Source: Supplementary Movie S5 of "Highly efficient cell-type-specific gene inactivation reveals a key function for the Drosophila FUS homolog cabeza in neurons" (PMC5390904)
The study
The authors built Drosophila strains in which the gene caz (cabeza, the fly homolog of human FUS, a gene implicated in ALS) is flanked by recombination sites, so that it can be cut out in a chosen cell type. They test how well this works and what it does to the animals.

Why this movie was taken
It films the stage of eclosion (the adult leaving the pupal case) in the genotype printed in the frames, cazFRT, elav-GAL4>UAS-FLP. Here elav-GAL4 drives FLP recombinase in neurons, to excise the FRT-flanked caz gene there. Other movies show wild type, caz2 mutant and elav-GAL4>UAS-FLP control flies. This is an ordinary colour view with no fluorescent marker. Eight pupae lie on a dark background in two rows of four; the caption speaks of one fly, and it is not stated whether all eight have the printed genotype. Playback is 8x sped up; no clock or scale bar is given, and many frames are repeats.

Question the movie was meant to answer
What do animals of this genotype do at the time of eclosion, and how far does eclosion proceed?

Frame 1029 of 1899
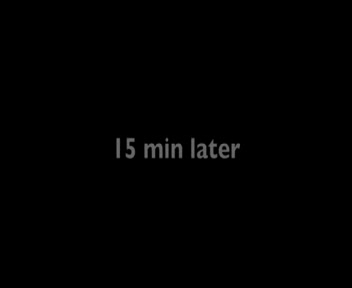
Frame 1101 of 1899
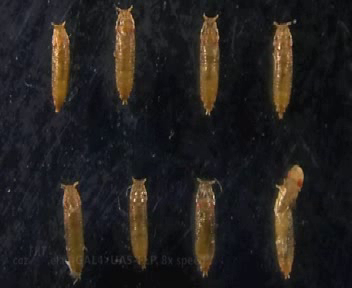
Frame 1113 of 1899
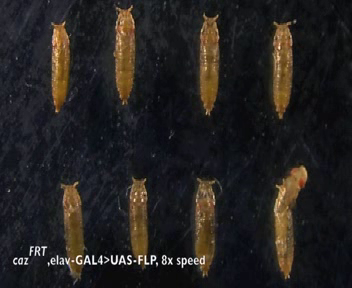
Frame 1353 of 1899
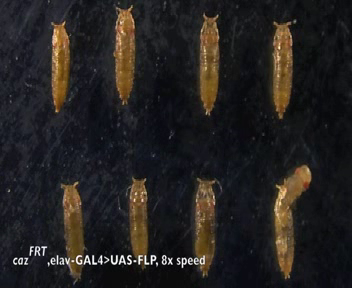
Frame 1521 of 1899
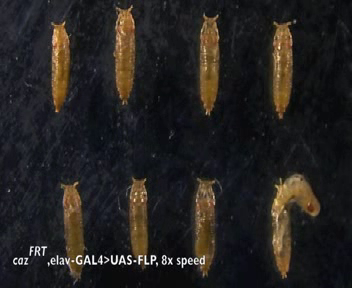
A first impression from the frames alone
Stick-slip exit: a long stall, then a burst that gains more than the 15-minute gap did. Seen: the pose at frame 1101 is only modestly ahead of frame 1021 despite the stated 15 minutes between them, then from about frame 1290 to 1521 the trunk pours out and the case empties. Inference: output was not steadily failing; either a mechanical threshold (thorax width, a snag, a tearing case) was passed, or a stronger motor phase was recruited late. This argues against simple progressive fatigue as the cause of the earlier stall.

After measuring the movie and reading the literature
A slow fly stalls, then surges while hatching
One fly lacking the FUS-like gene in its neurons rocked its head at a steady slow beat while gaining very little, then pushed much of its body out of the pupal case in a far shorter time and stuck again; the three normal flies filmed in the same study also moved slowly before speeding up, though not all in the same way.

The stall and surge are real in the one fly that moves out of its case. What started the surge cannot be told from this film: the uncut recording, other animals and any measure of force are missing.

The area of fly outside its initial outline was 278 px before the cut, 412 px after the stated 15 minutes, and 431 px at frames 1253-1285. It then rose to about 955 px by frames 1545-1600, close to four times what the cut interval gained. A two-slope fit places the onset at frame 1274, interval 1246-1298. Wings and sideways bending inflate the late values, but the case empties over the same frames and neighbouring pupae show no splice or light change.

During the stall the head rocks steadily, every 33.9 and 32.8 frames before the cut and 31.0 after it, without loss of amplitude. This passes a shuffled null, and static pupae show nothing like it. It speaks against simple progressive fatigue before the surge, although head motion is not force. In the surge this slow beat is lost. I first thought a quicker 16-frame beat replaced it; it fails the null (0.21 against 0.23), so a quicker motor mode is not shown. The same test also misses pushes that are plainly visible in the S4 control, so even the loss of the beat may partly reflect a moving body.

A slow phase followed by acceleration is found in all three filmed control eclosions, but not in one form. In wild type pupa 4 the surge comes as the back of the thorax clears the rim. In S4 it begins with the thorax still inside, which counts against the thorax as a general threshold. The third was not checked for this. The two emerging caz2 flies were already stuck and cannot test it.

The best reading is the ordinary order of eclosion, drawn out and then arrested at the abdomen, about 60%; the trigger is untested. 'Stick-slip' is too strong, since no give is visible and the advance lasts about 300 frames. A caz-specific slow beat is weak: one mutant fly shows it, and one of two emerging caz2 flies beats at the rate of wild type pupa 4.

The source reports failed eclosion from motor incapability and plots survivors in Figures 2c and 3n; no time course was found in the text passages, those figures or the supplement text. Eclosion-hormone mutants that pump the ptilinum but lack coordinated exit peristalsis are the nearest opened case. What remains new is the time course of one animal.

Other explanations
1. Late switch to a stronger or quicker motor mode as the cause: about 20%. For: the slow beat disappears in the surge. Against: the faster beat fails its null test, and timing cannot order the two events. No force or muscle measurement exists.
2. Snag or tearing case giving way: about 10%. For: a head step at 1289-1293. Against: no visible give at the rim at 1257-1325, and the advance lasts about 300 frames, so 'stick-slip' is too strong.
3. Artefact of cut, speed or bending: about 5%. For: edited film, area affected by wings and flop. Against: static pupae steady and case emptying agrees.
Remainder: other or mixed. Progressive fatigue before the surge is disfavoured (beat period and amplitude do not decline across the cut), but head movement is not force, and the final arrest after about 1550 may be weakness.

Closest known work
Nearest: PMC7225733 (opened, passages). Eh-null flies rescued in Inka cells open the operculum, pump the ptilinum and fail or only partly emerge, with sporadic abdominal contractions and without the coordinated rhythmic peristalses of wild type. Same: head pumping without exit, partial emergence. Differs: hormone gene, no late surge in the passages read. Left as new here: only the time course of one caz neuronal knock-out fly.
PMC6219715 (opened, passages): caz mutants fail to eclose from motor deficits; no kinematics in passages read. PMC12393706 (opened, passages): loss of EHR cells lengthens larval ecdysis at least 10 times, unsuccessfully. PMC5489222 (opened, passages): filmed ptilinum extension at 1 frame per 5 min. PMC10671814 (opened, passages): thorax anatomy around emergence. Miyan 1989 is cited in PMC7225733 and was not opened.

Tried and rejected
16-frame surge beat: claimed from checks, failed the shuffled null in a check (0.21 against 0.23), withdrawn. Earlier 13.4-frame spectral value also dropped. Thorax clearing as a general trigger: narrowed after S4. Geodesic length: fails when bent. Red-eye tracking in S4: contaminated by the pupa above. WT pupa 2 period of 39.8 frames: trend-dominated. S4 pushes are visible in the kymograph but the image-repeat test finds no peak above the null, so that test can miss pushes when the body also advances; the missing beat in the mutant surge must be read with this in mind. Not possible here: the uncut recording, true frame rate, force, other animals. Eight searches found no eclosion length-time curve in caz mutants.

